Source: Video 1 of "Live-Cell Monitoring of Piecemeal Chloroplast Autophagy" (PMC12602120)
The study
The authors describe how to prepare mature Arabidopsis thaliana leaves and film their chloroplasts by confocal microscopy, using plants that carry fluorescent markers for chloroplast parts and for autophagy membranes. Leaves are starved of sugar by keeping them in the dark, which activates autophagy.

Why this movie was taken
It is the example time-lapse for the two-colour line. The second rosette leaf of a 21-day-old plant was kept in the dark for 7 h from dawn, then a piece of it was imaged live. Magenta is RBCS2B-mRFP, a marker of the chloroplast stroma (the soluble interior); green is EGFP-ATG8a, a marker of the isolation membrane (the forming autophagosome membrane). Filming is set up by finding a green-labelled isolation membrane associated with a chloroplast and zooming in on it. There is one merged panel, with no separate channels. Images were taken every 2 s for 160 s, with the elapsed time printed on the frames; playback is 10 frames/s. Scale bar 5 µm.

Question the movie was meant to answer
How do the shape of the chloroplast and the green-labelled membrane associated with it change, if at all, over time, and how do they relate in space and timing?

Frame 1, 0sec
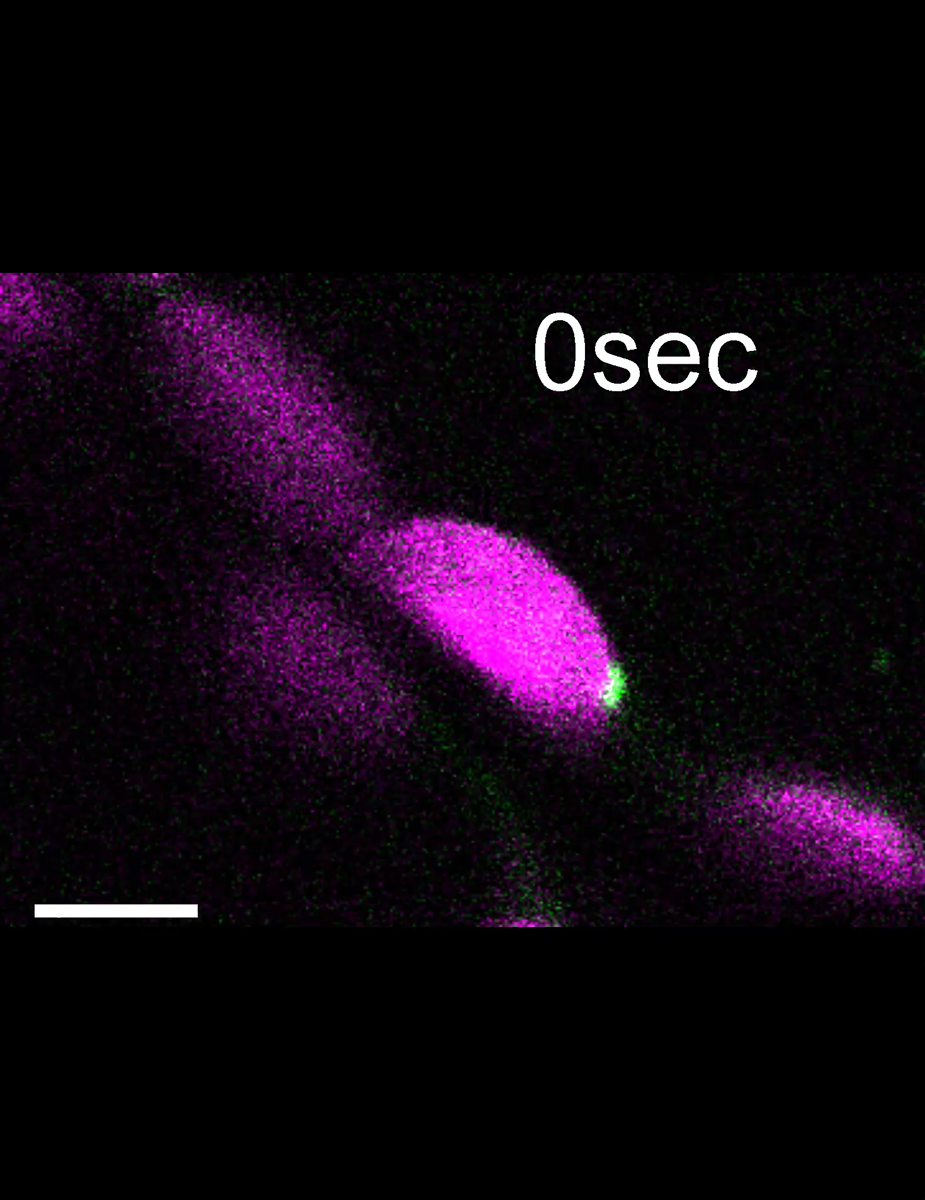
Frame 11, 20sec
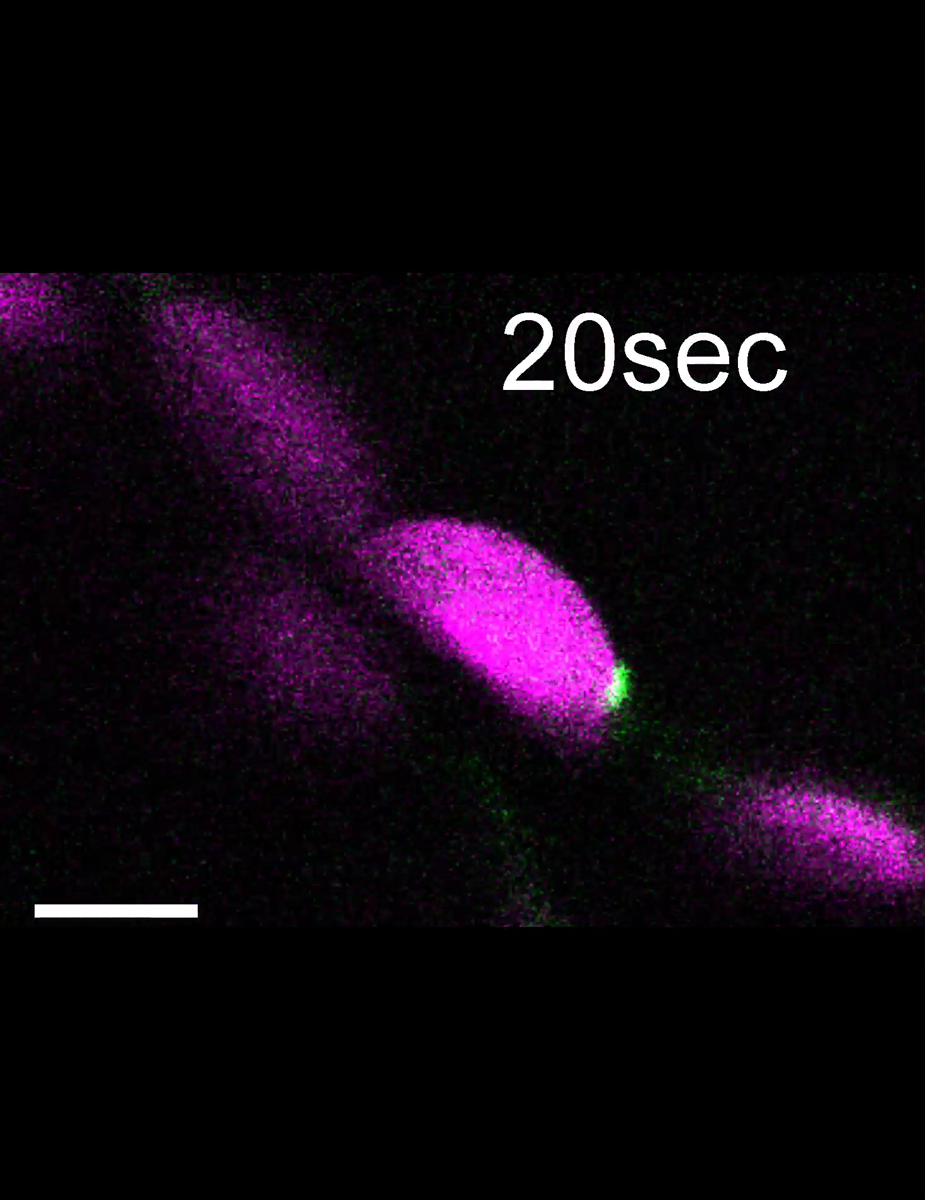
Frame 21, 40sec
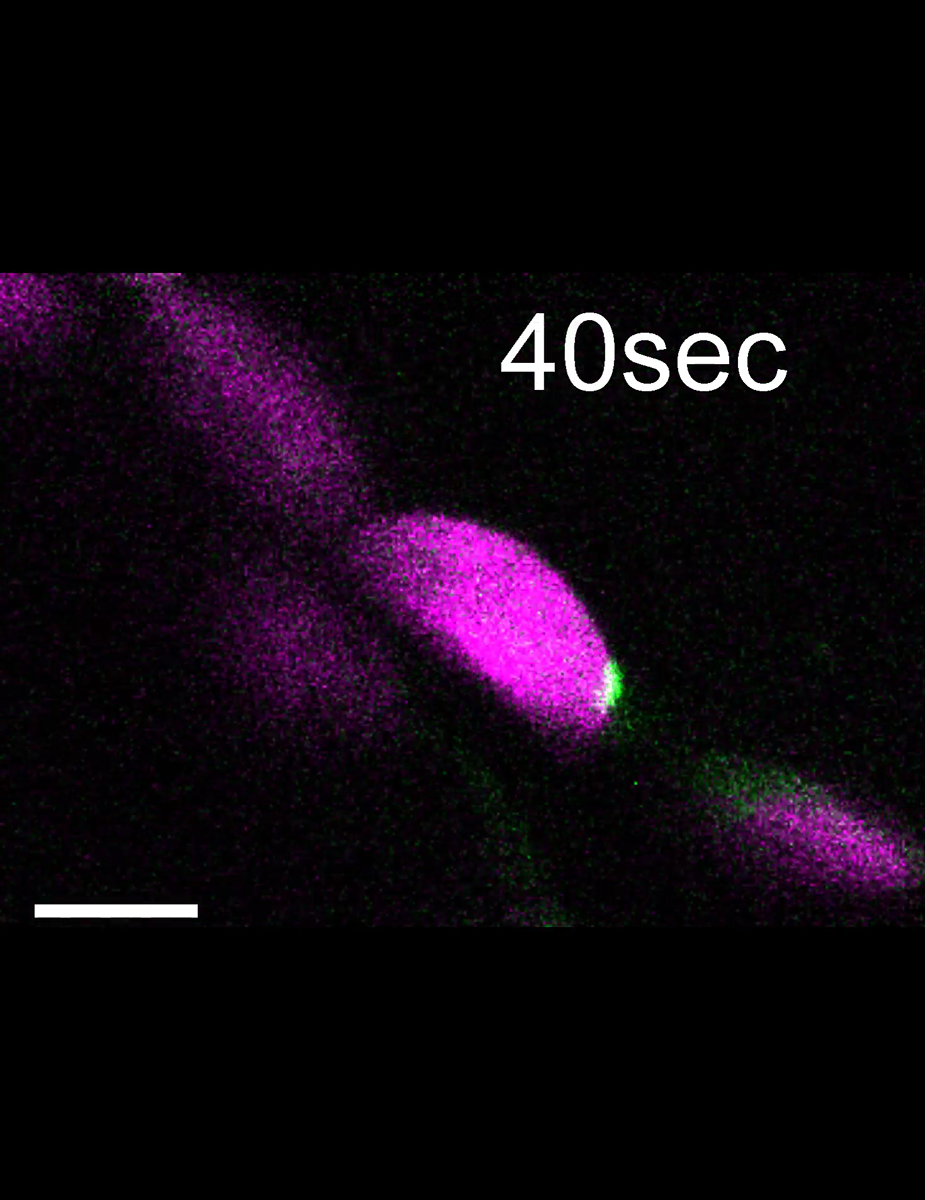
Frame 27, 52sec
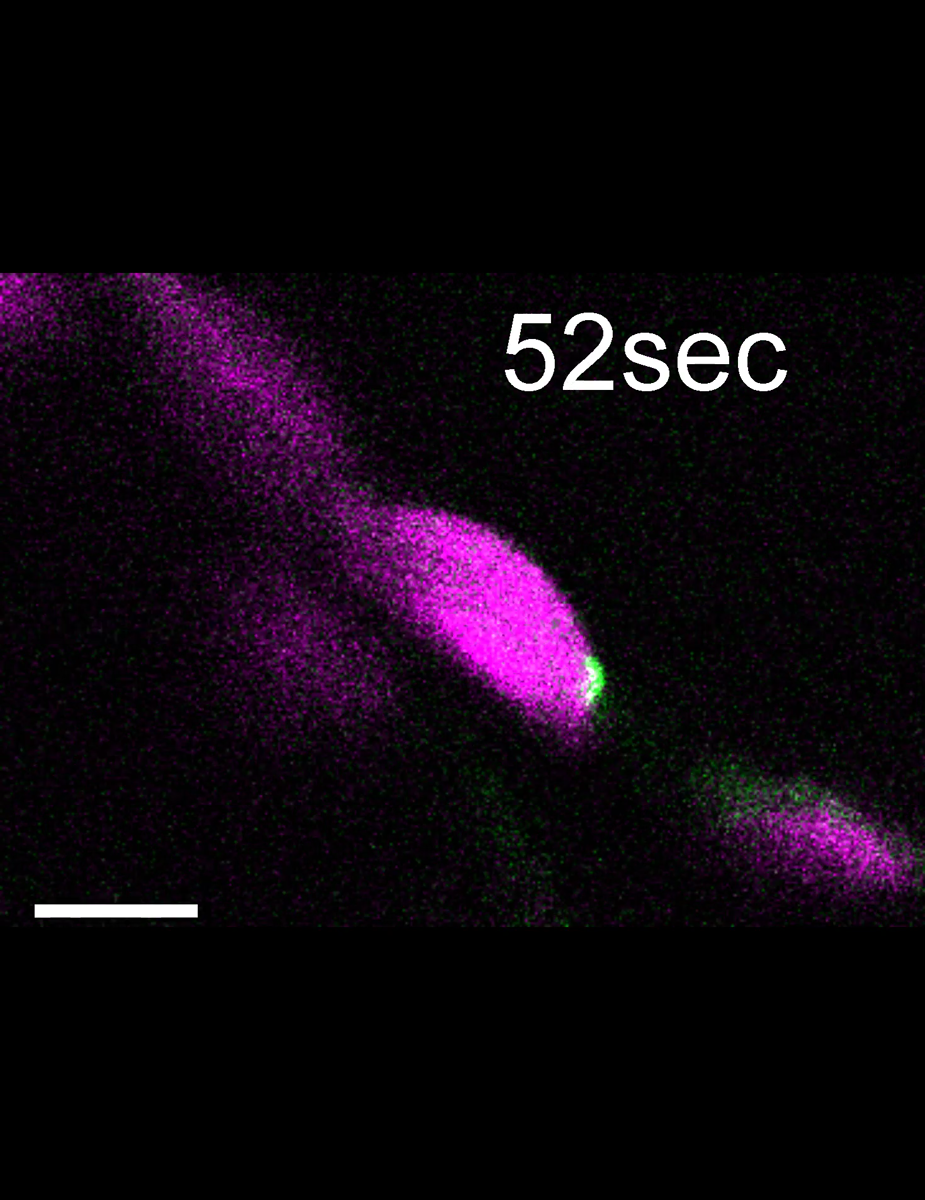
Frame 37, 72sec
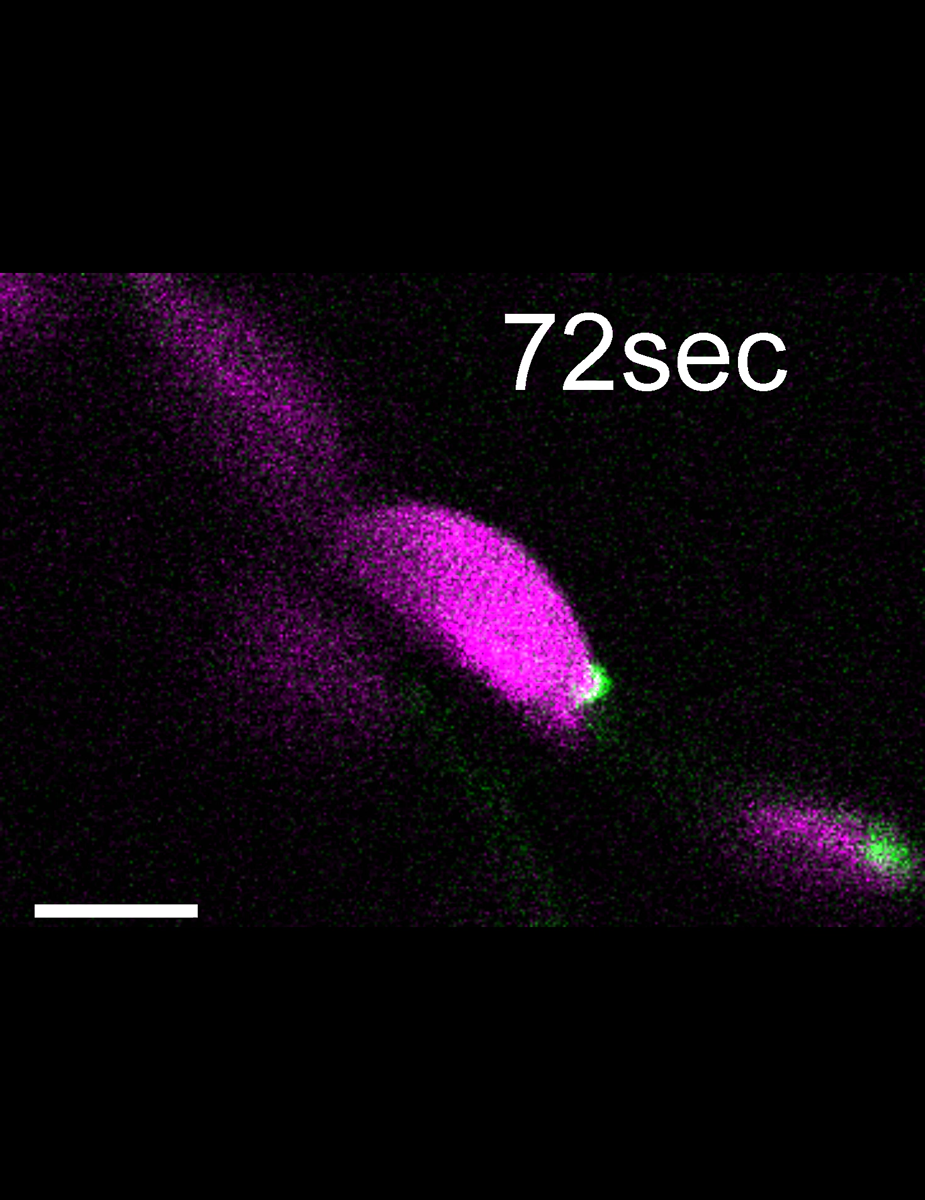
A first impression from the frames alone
The docked membrane stays flat for about a minute, then changes to a dome over stroma within about 10–20 s. Seen: the ATG8a crescent lies on a nearly smooth stromal edge from 0 to about 52–58 s. It is a short thick cap by 62–72 s, and a pointed RBCS2B-mRFP projection lies under it from about 78 s. The docked state therefore looks like a pause followed by a switch, not steady budding at one rate. Inference: something may have to build up before bending begins, such as enough membrane, rim curvature, receptor density, or local weakening of the envelope. Docking before protrusion is already known from other starved leaves; the pause and the abruptness are the less explained part. Caveats: docking predates the recording, the chloroplast shifted at 44–54 s so tilt could hide an earlier shallow bulge, and this is one event.

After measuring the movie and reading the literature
Autophagy membrane lies flat, then domes over chloroplast
In the one event filmed here, a patch of autophagy membrane stayed flat on a chloroplast for about 45–60 seconds and then bent, while the chloroplast bulge beneath it took well over a minute to become a bud; the same group had already timed such a delay in two other events.

When a leaf cell is starved, autophagy membranes settle on chloroplasts and cut off small buds of stroma. The first reader saw the membrane wait, flat, for about a minute and then switch to a dome within 10–20 s. This is one event in one plane; three-dimensional data, first contact and repeats were not available, so nothing below generalises by itself.

The wait is real in this plane. For 44 s the ATG8a patch keeps its length-to-width ratio and curvature, with slopes not distinguishable from zero, and over 0–104 s a delayed change fits four shape measures better than a steady one. A simulated sheet bending steadily from the start shows no such delay. The paper's separate-channel stills agree: stroma smooth through 60 s, a projection at 80 s. For the stroma alone the case is weaker: the edge starts to move near 32 s, and over 0–150 s a delay is barely preferred to a straight line.

The switch is only partly supported. Thresholded aspect ratio and curvature change within about 4–14 s from 60 s; a simulated jump gives a similar curvature ramp. But second-moment aspect ratio takes about 35 s and the first stromal rise about 33 s, and most aspect ramps lengthen when the window is extended to 120 s. Part of the early stromal change overlaps a turn and apparent shrinkage of the chloroplast. The dome is not the finished bud either: the stroma stays near 0.3 µm from 60 to 100 s and reaches about 0.9 µm only at 140–150 s.

Why it waits is untested. The patch appears to grow by roughly 3% per 10 s while flat, but not at the lowest threshold, and before the chloroplast turns the increase is within about two standard errors for disc intensity and threshold-90 area. Theory of free autophagosomes does predict no bending up to a critical area and then a jump, so a growth threshold is plausible. Receptor density, rim proteins and envelope weakening were not labelled.

The pause itself is known. The same group's eLife study (PMC11542923) times it in two of two measured events: aspect ratio begins to fall at about 40 s and the bud appears at about 50 s, growing gradually to about 120 s in the first. All these clocks start after docking, so the full length of the flat state is unknown everywhere. What is left is a possible fast bending step separate from slow extrusion, supported by two measures and contradicted by two.

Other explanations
1. Tilt or focus change uncovers a bulge already present outside the plane. For: area, axis and position change at 30–60 s, when stromal protrusion starts. Against: between 60 and 66 s area changes by 0.3 µm² and axis by 1.4° while curvature jumps. 15% as full cause; 45% as a contributor to the apparent onset. Test needed: z-stack, not available.
2. Smooth, accelerating budding made to look like a switch by threshold and saturation. For: gradual second-moment aspect and shoulder, window-dependent ramp, simulated steady bending itself gives a 14–30 s curvature ramp. Against: observed ramp is shorter (4–13 s) and starts at 60 s. 40% for the abruptness, 10% for the flat phase.
3. Stroma or weakened envelope moves first and the membrane follows. For: stromal onset 32 s against 44–60 s for the cap. Against: overlaps the tilt and is under 0.2 µm until about 50 s. 10–15%; undecidable here.
4. Video compression: under 5%; difference peaks miss 62–66 s.

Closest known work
PMC11542923 (opened in part; figures could not be viewed): same group, sugar-starved Arabidopsis leaves, GFP-ATG8a with a stromal marker. Fig. 6C: ATG8a aspect ratio starts to fall at about 40 s and nears 1 at about 100 s; bud appears at about 50 s and grows gradually to about 120 s. Second event (Fig. 6 supplement 1): about 40 s and 50 s. Flat docking precedes budding; 23% of 157 ATG8a structures lay flat on chloroplasts. Same: flat phase, then bending, then gradual bud. Left as new: only the separate rate of the curvature change, unproven here. In the parts read there is no abruptness fit and no explanation of the wait.
PMC7479497 (opened at passages): theory for free autophagosomes; no bending to a critical area, then a jump and continuous closure. Same order of shapes; no chloroplast involved.
PMC10762205 (not opened; abstract opening): flat, cup and sphere shapes from electron microscopy.
PMC7609059 (not opened; abstract opening): isolation membranes tethered to mitochondria.

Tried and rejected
Circle extrapolation from the upper flank: fitted radius 4–89 µm, unstable; replaced by alignment to the early contour. Lower shoulder: out of focus, too noisy. Minor axis: no evidence for delay. Flank image correlation at 52–74 s: near-zero shifts even while the outline moved, not trusted. First simulation started at aspect 3.8, unlike the movie; repeated with about 2.0, still with ideal optics and much larger fit differences than the real data in most runs. Growth during the flat phase: downgraded after the threshold test. Green loss after 60 s may be focus, bleaching or geometry; not interpreted. First contour script returned nothing. The neighbouring chloroplast's green spot was not analysed.

